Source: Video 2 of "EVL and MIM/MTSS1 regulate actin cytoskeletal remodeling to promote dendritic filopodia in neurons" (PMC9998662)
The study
The authors use cultured mouse cortical neurons to ask whether the Ena/VASP family of actin elongation factors (MENA, VASP, EVL) plays a part in dendritic filopodia, the thin actin-rich protrusions from dendrites that can precede dendritic spines.

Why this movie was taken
It is part of the overexpression experiments. Live primary mouse cortical neurons at day 11 in vitro express mRuby2-LifeAct (labels F-actin) plus EGFP alone (top row, control), EGFP-MENA (middle row) or EGFP-EVL (bottom row). Each row shows a segment of dendrite. Left: merge of EGFP or the EGFP-tagged protein (cyan) and LifeAct (magenta). Right: the EGFP channel alone as a rainbow intensity map (red = highest, purple = lowest), with a thin outline of the LifeAct-positive borders. TIRF microscopy, one frame every 5 s for 5 min (clock 0 to 300 s), played at 10 frames per second. Scale bar 10 µm.

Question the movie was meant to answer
Where are MENA and EVL found in dendrites and their filopodia over time, and how do the signal and the filopodia behave compared with EGFP alone?

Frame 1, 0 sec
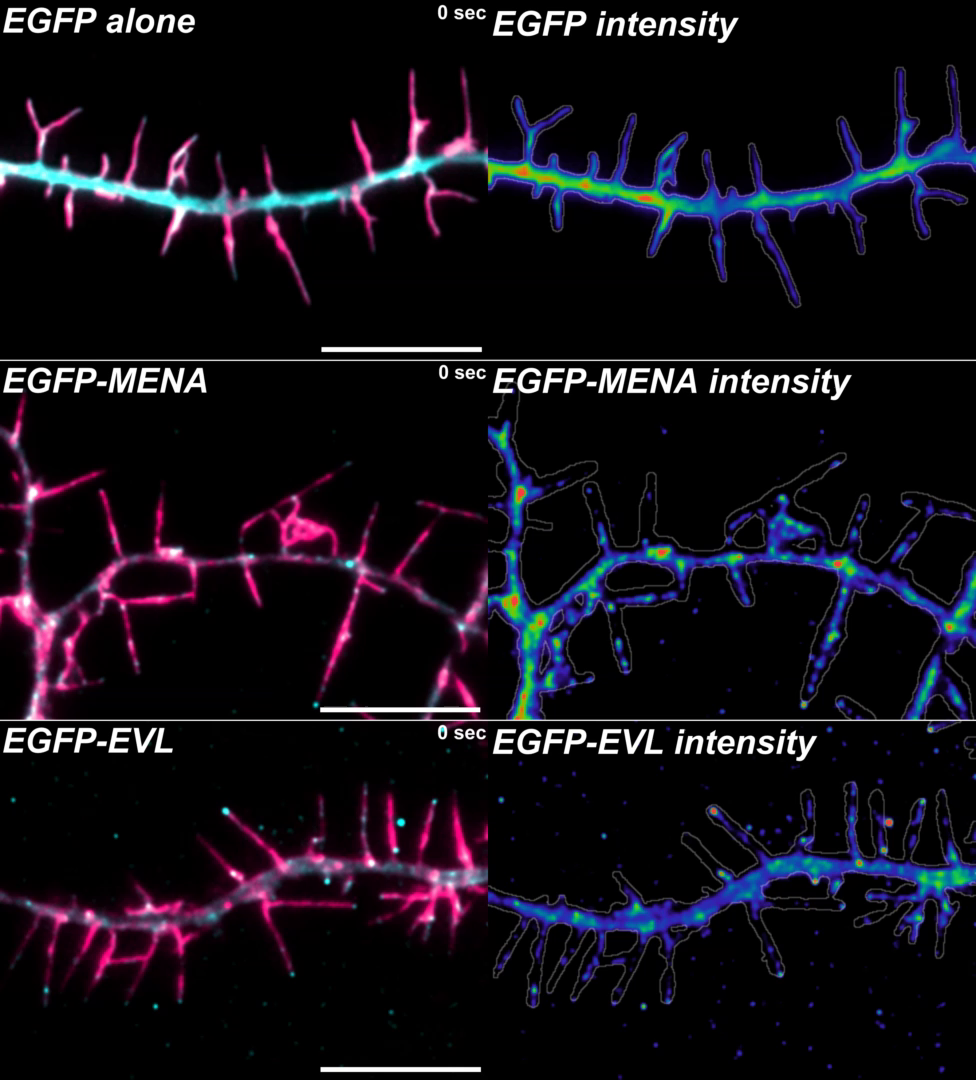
These young cortical dendrites are at the stage of sending out filopodia, thin protrusions packed with actin filaments whose growing barbed ends generally face the tip. Length reflects a balance between polymerization at the tip and rearward flow and disassembly. In other cells, Ena/VASP tetramers sit on barbed ends, deliver profilin-actin and hold off capping protein, so filaments keep elongating. The experiment asks where extra MENA or EVL goes, with EGFP alone showing how an inert protein fills the same volume.

All three dendrites already bear many filopodia, some branched, with LifeAct concentrated in them relative to the shaft. EGFP alone fills the thick shaft and fades smoothly into the thin filopodia, as expected of a freely diffusing protein. EGFP-MENA instead gathers in patches in the shaft and at several filopodial bases, and in puncta strung along the filopodia, with an occasional spot at a tip. EGFP-EVL fills the shaft more evenly but also forms discrete spots at several filopodial tips and some bases, suggesting local binding, probably to actin ends or adaptors. Similar specks lie outside the EVL dendrite, so only spots that stay with a filopodium can be trusted. One segment per condition cannot establish differences in filopodial number or length, and motility is still to be seen.

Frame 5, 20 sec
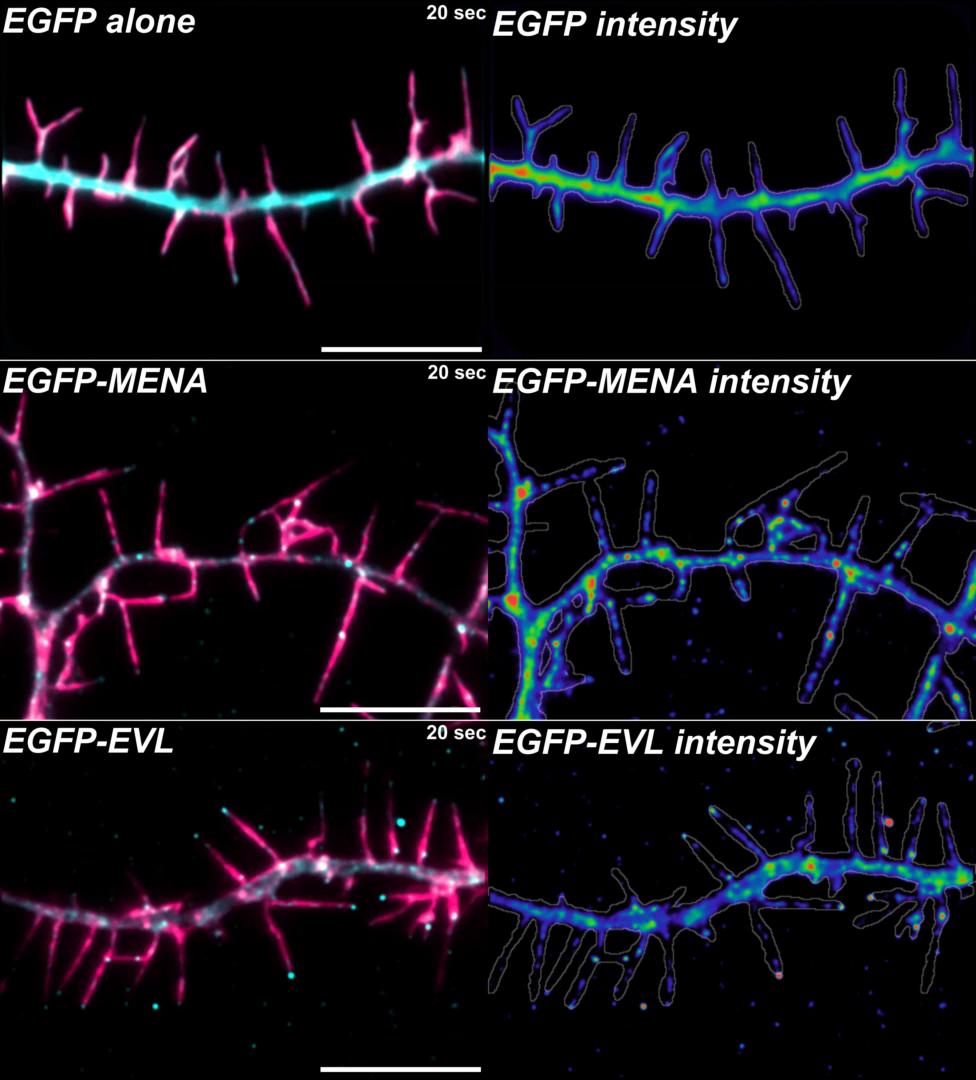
Individual filopodia now lengthen or shorten within 20 s while most neighbours hold still, so each one seems to set its own balance of actin assembly and retraction. In the MENA cell, a filopodium on the vertical dendrite gains roughly 1.5 µm, near 5 µm/min, with EGFP-MENA at its new tip. That fits MENA promoting barbed-end elongation there, though one case cannot show cause. On the long downward filopodium the tip spot fades and a brighter punctum appears midway along the shaft, then shifts about 0.3 µm toward the base between 15 and 20 s. Rearward flow of the bundle could carry it that way, although its first appearance midway looks more like new binding.

EVL stays at the tip of an upward, slanting filopodium and flickers at a sideways one. It also builds on a downward filopodium that gains only about 0.4 µm by 15 s and loses it again by 20 s. The stout upright filopodium shortens by about 0.6 µm with little tip EVL. Tip EVL therefore need not mean net growth, although assembly matched by rearward flow would also leave length unchanged. One upright EVL filopodium appears longer, but its signal is faint, so it may partly be moving in the TIRF field. Control filopodia and EGFP barely change.

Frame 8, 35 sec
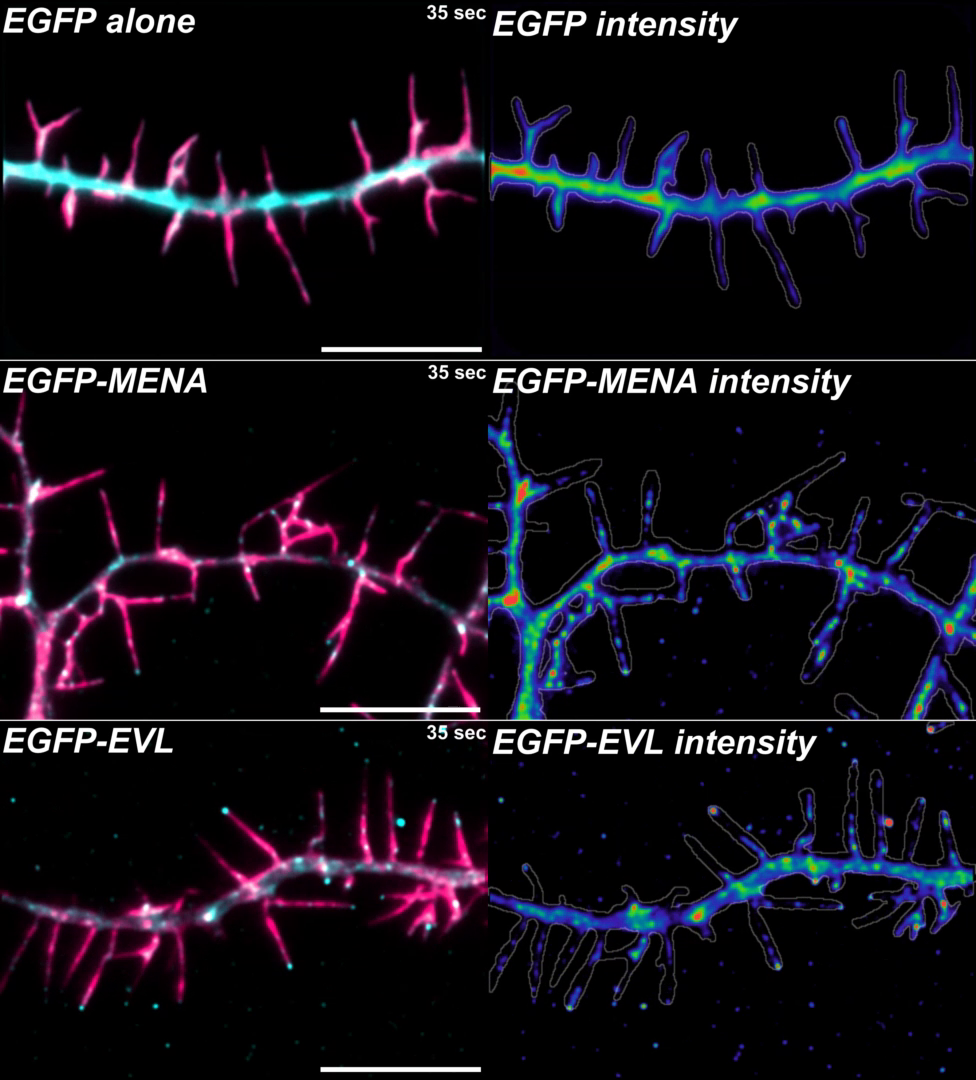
The MENA cell's filopodia now show the retracting side of the actin balance. The filopodium on the vertical dendrite that had just lengthened withdraws by about 1.3 µm, and its tip MENA spot is gone. Growth and tip MENA thus ended together here, though 5 s sampling cannot show which came first. The long downward filopodium also draws in by about 1.5 µm, mostly between 25 and 30 s.

As it does so, its midway MENA punctum bulges out sideways by 30 s. By 35 s a second strand lies beside the parent, with a MENA patch farther out. A side branch may be starting where MENA had gathered, but a bundle that folds or splits as it shortens would look similar. A neighbouring filopodium gains a tip MENA spot without clearly lengthening.

EVL brightens at the upward-slanting tip, whose length holds, but at the sideways tip it drops out at 30 s and is back faintly by 35 s without obvious retraction. The downward EVL filopodium shortens by about 0.5 µm with its tip spot still attached. The stout upright one shortens by a further 0.4 µm and gains a tip EVL spot only at 35 s, when it stops. Control filopodia remain nearly still.

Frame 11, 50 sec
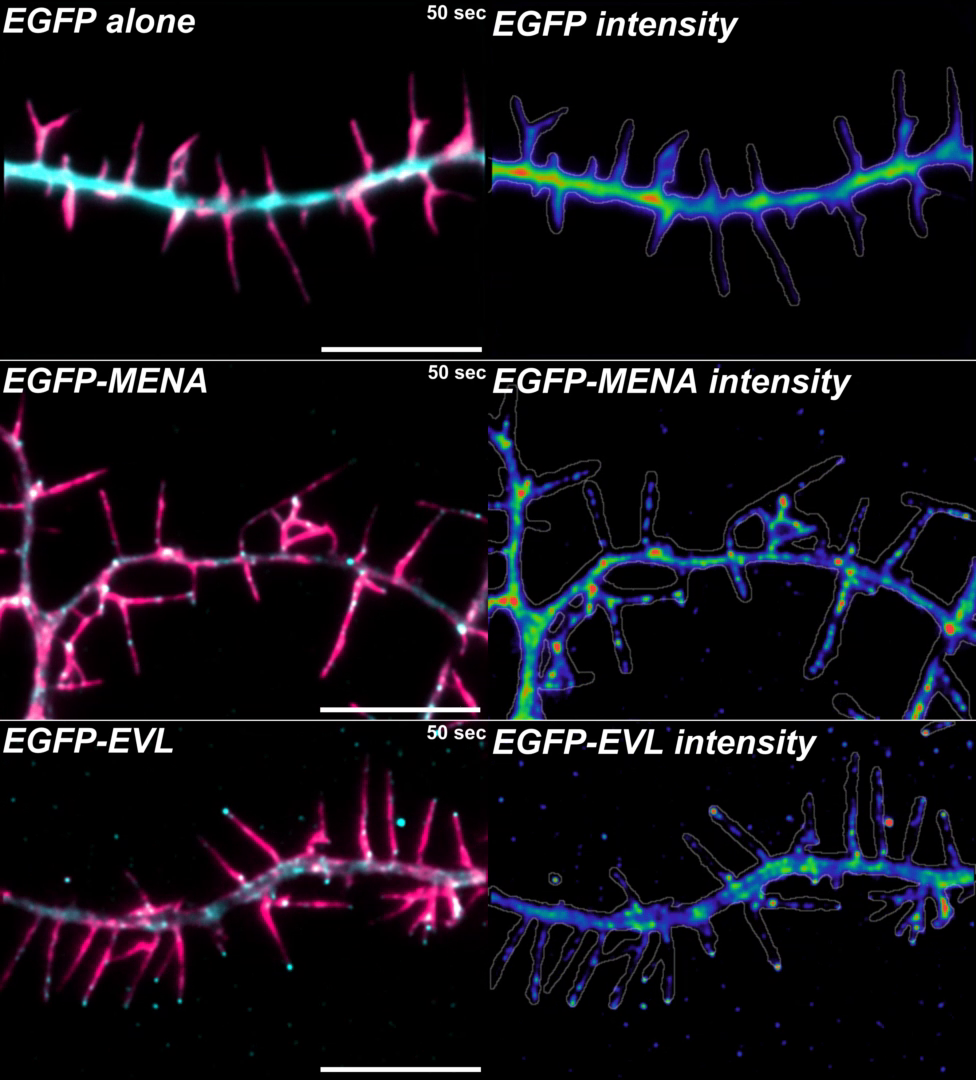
Both Ena/VASP cells keep remodelling individual filopodia, and tip occupancy remains separable from growth. In the MENA cell, the second strand on the long downward filopodium is gone by 40 s, leaving a single bundle, so it was a brief split or fold, or a branch that failed. A sideways filopodium nearby refills with LifeAct up to its neighbour, with MENA at its leading part and then at the meeting point. This link was continuous at the start and had thinned, so actin is probably being restored along an existing connection. Another filopodium's tip MENA brightens, then dims, without changing length.

EVL stays at the upward-slanting and downward tips while both hold their length. On the left of the EVL dendrite, a short, branched filopodium gives way to a strand reaching roughly 3 µm farther, with an EVL spot at its end. Such speed suggests swinging into the TIRF field as much as polymerization.

The control is not inert: one filopodial base broadens in LifeAct, and EGFP fills it evenly, as expected for added volume, although this row also softens slightly in focus.

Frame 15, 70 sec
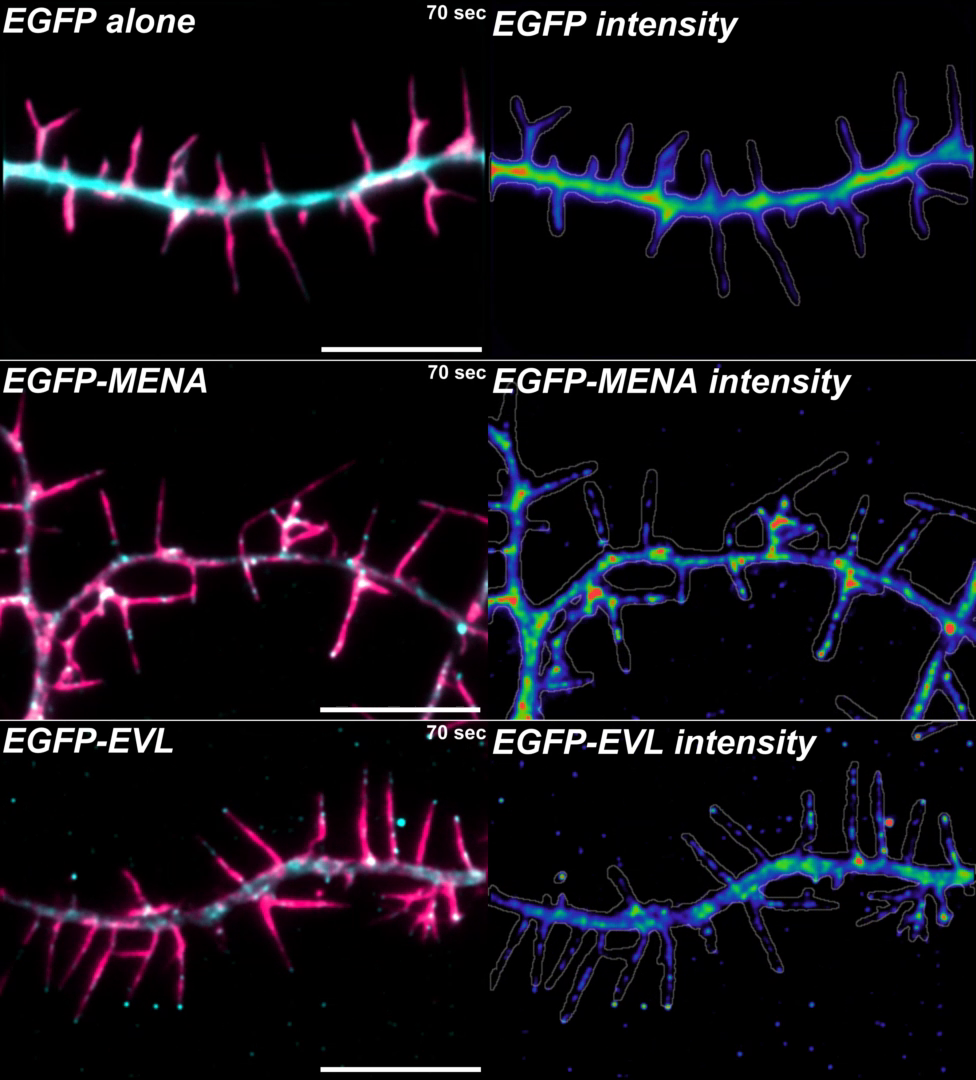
MENA now reaches the tip of a filopodium that is shrinking, so tip recruitment does not guarantee net growth. The long downward MENA filopodium shortens by about 1.4 µm, near 4 µm/min, and a MENA spot builds near its tip from about 60 s as it withdraws. Rearward flow or disassembly may outpace assembly there, or MENA may mark ends that are not elongating; a tip bending slightly out of the TIRF field could also look shorter. MENA also gathers at this filopodium's base, but leaves the meeting point of the filled-in sideways link, whose actin persists.

One downward EVL filopodium on the left lengthens by roughly 1 µm with EVL at its end, the opposite pairing. The upward-slanting tip keeps its length as its EVL dims. Another upright filopodium loses its hooked base and fills with LifeAct, more a straightening of existing actin than clear growth. Some specks below the downward EVL filopodia stay put off the tips, so not all are tip EVL. Control filopodia barely move.

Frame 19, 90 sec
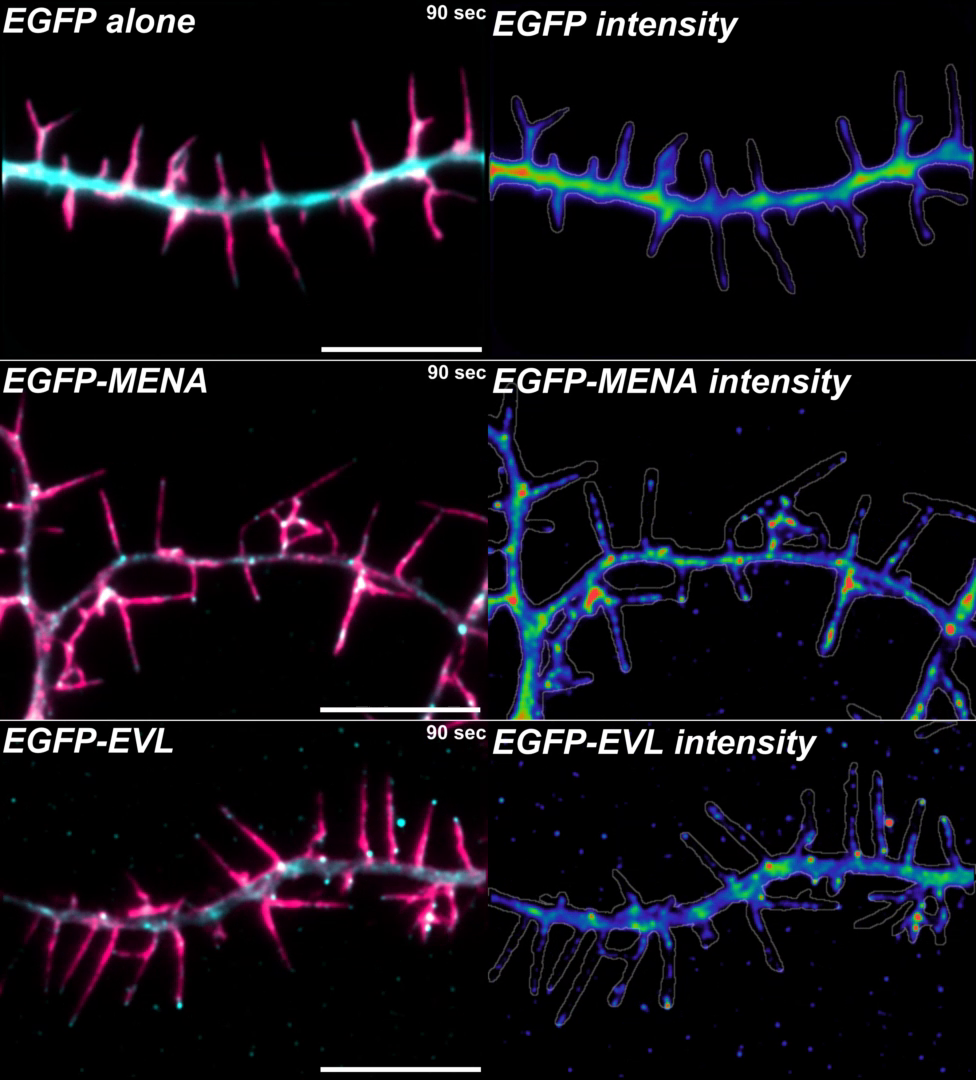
Retraction in the long downward MENA filopodium has stalled. Its length holds through this interval, so assembly and actin loss are roughly balanced. A MENA punctum about 1 µm behind the tip moves roughly 0.5 µm toward the base between 75 and 80 s, as rearward flow would carry it. MENA stays near the tip until about 85 s; by 90 s that spot has gone and a punctum roughly 1 µm back is bright. A weak one already lay there at 85 s, so one site probably emptied while another filled. At this filopodium's base, a side prong reaches about 1 µm farther with MENA at its end at 80 s, then draws back by 85 s. In a nearby downward filopodium, MENA puncta also come and go near the tip with little length change.

EVL persists at several stationary tips, including two upright filopodia. At the upward-slanting tip it brightens, then largely disappears by 90 s without retraction, so EVL loss need not trigger collapse within seconds. The branched cluster rearranges, with EVL gathering at its junctions.

The control's longest filopodium swells nearer its base, where EGFP fills the added volume, and looks up to 0.8 µm shorter. Its dim tip and this row's drifting focus make that retraction uncertain.

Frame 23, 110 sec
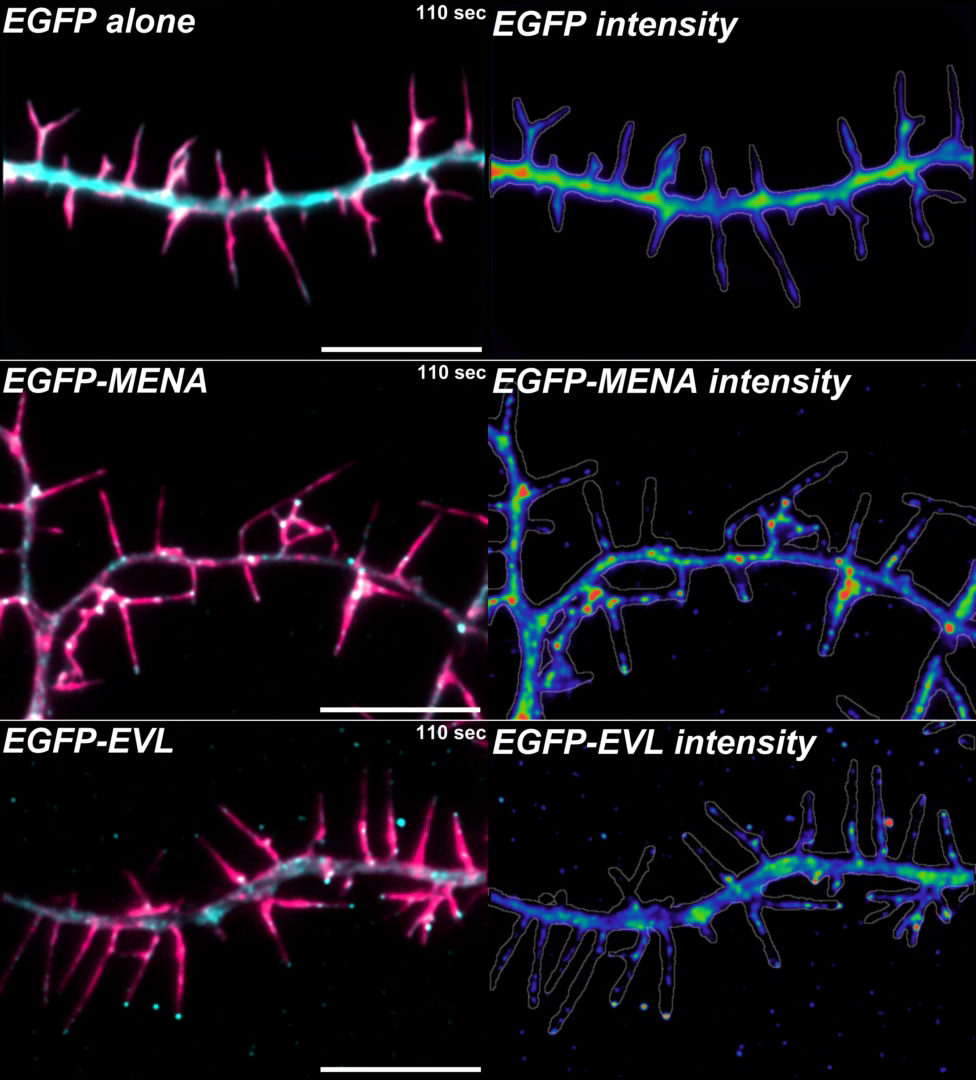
EVL filopodia supply the clearest extension here, and one reverses within seconds. The upward-slanting filopodium reaches about 0.9 µm farther by 100 s, with EVL reappearing along its outer part and at its new end, then draws most of that back by 110 s as its EVL dims. Assembly at the tip could do this, though bending through the TIRF field could contribute. Two downward EVL filopodia lengthen by about 0.5 to 0.7 µm; one carries a tip spot all the way, at roughly 2 µm/min, and the other has only faint EVL.

The compact branched cluster opens by about 100 s into splayed filopodia, with EVL on several ends. Separation of bundled or crossed filopodia explains this as readily as new branching. EVL reappears at the sideways tip by 105 s with little length change, so this end can apparently be reoccupied.

MENA occupies the long downward filopodium's tip at 100 to 105 s, then fades by 110 s as its length holds and MENA remains strong at its base. A neighbour gains a tip MENA spot with barely any extension.

The control's longest filopodium appears to regain about 0.9 µm, but the whole row sharpens by 110 s, so this may only be its dim outer part returning to focus.

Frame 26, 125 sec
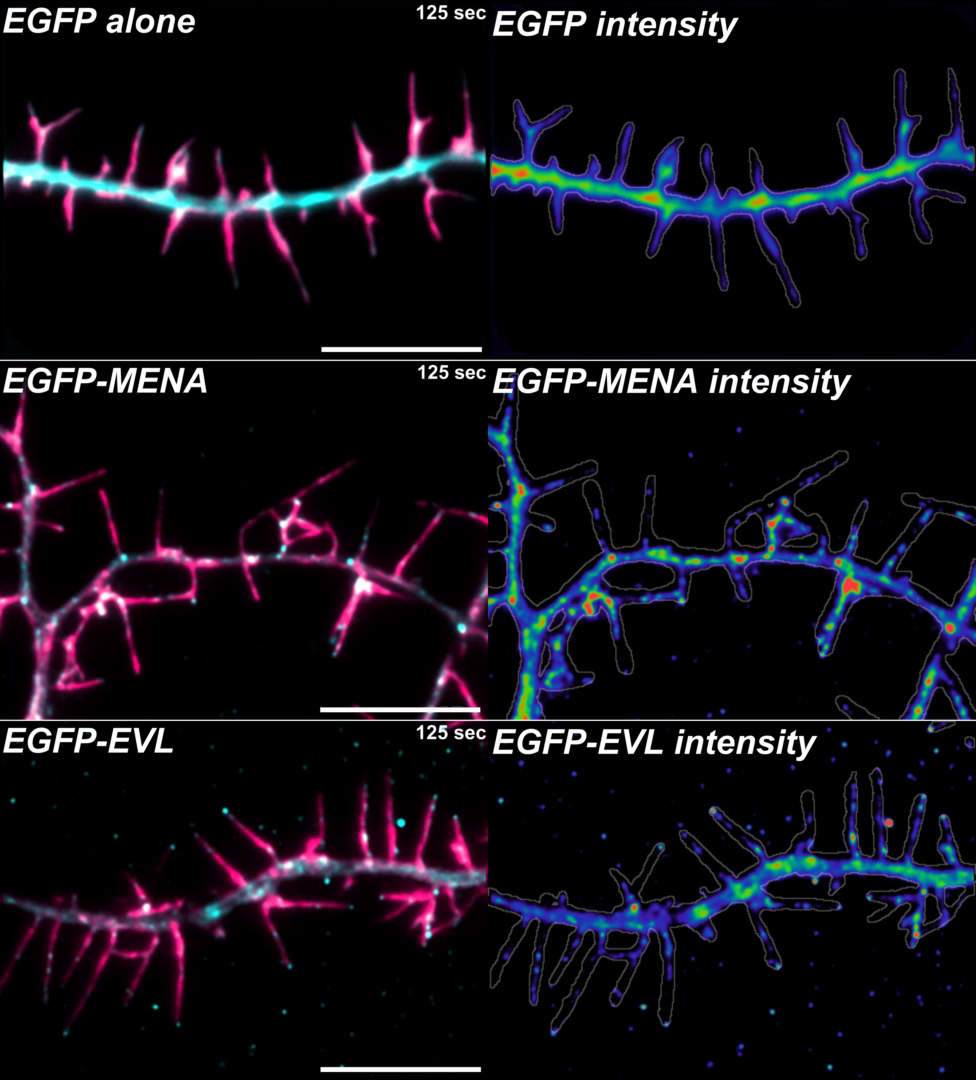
Tip occupancy now turns over in both Ena/VASP cells while most filopodial lengths hold, so the tagged proteins exchange at tips faster than most filopodia remodel. EVL returns to the upward-slanting tip by 115 s and remains to 125 s without extension. It fades by 125 s from a long downward tip on the left that also keeps its length. Another upward tip on the left gains EVL by 115 s, then dims as EVL concentrates near its base. The exception is the downward EVL filopodium that had begun to lengthen: it gains another 0.4 µm or so with EVL still at its end, as expected if EVL travels with elongating barbed ends.

In the MENA cell, the long downward filopodium regains tip MENA, and by 125 s its outer part is broader, with MENA beside the main bundle. Its reach barely changes, so filaments may be separating or folding sideways. A neighbouring downward filopodium loses tip MENA without retracting. These exchanges suggest reversible binding, although movement in the TIRF field could contribute.

The EVL cell's branched cluster folds partly inward, with EVL still on one downward end. Control filopodia barely move, and EGFP remains smoothly distributed within them.

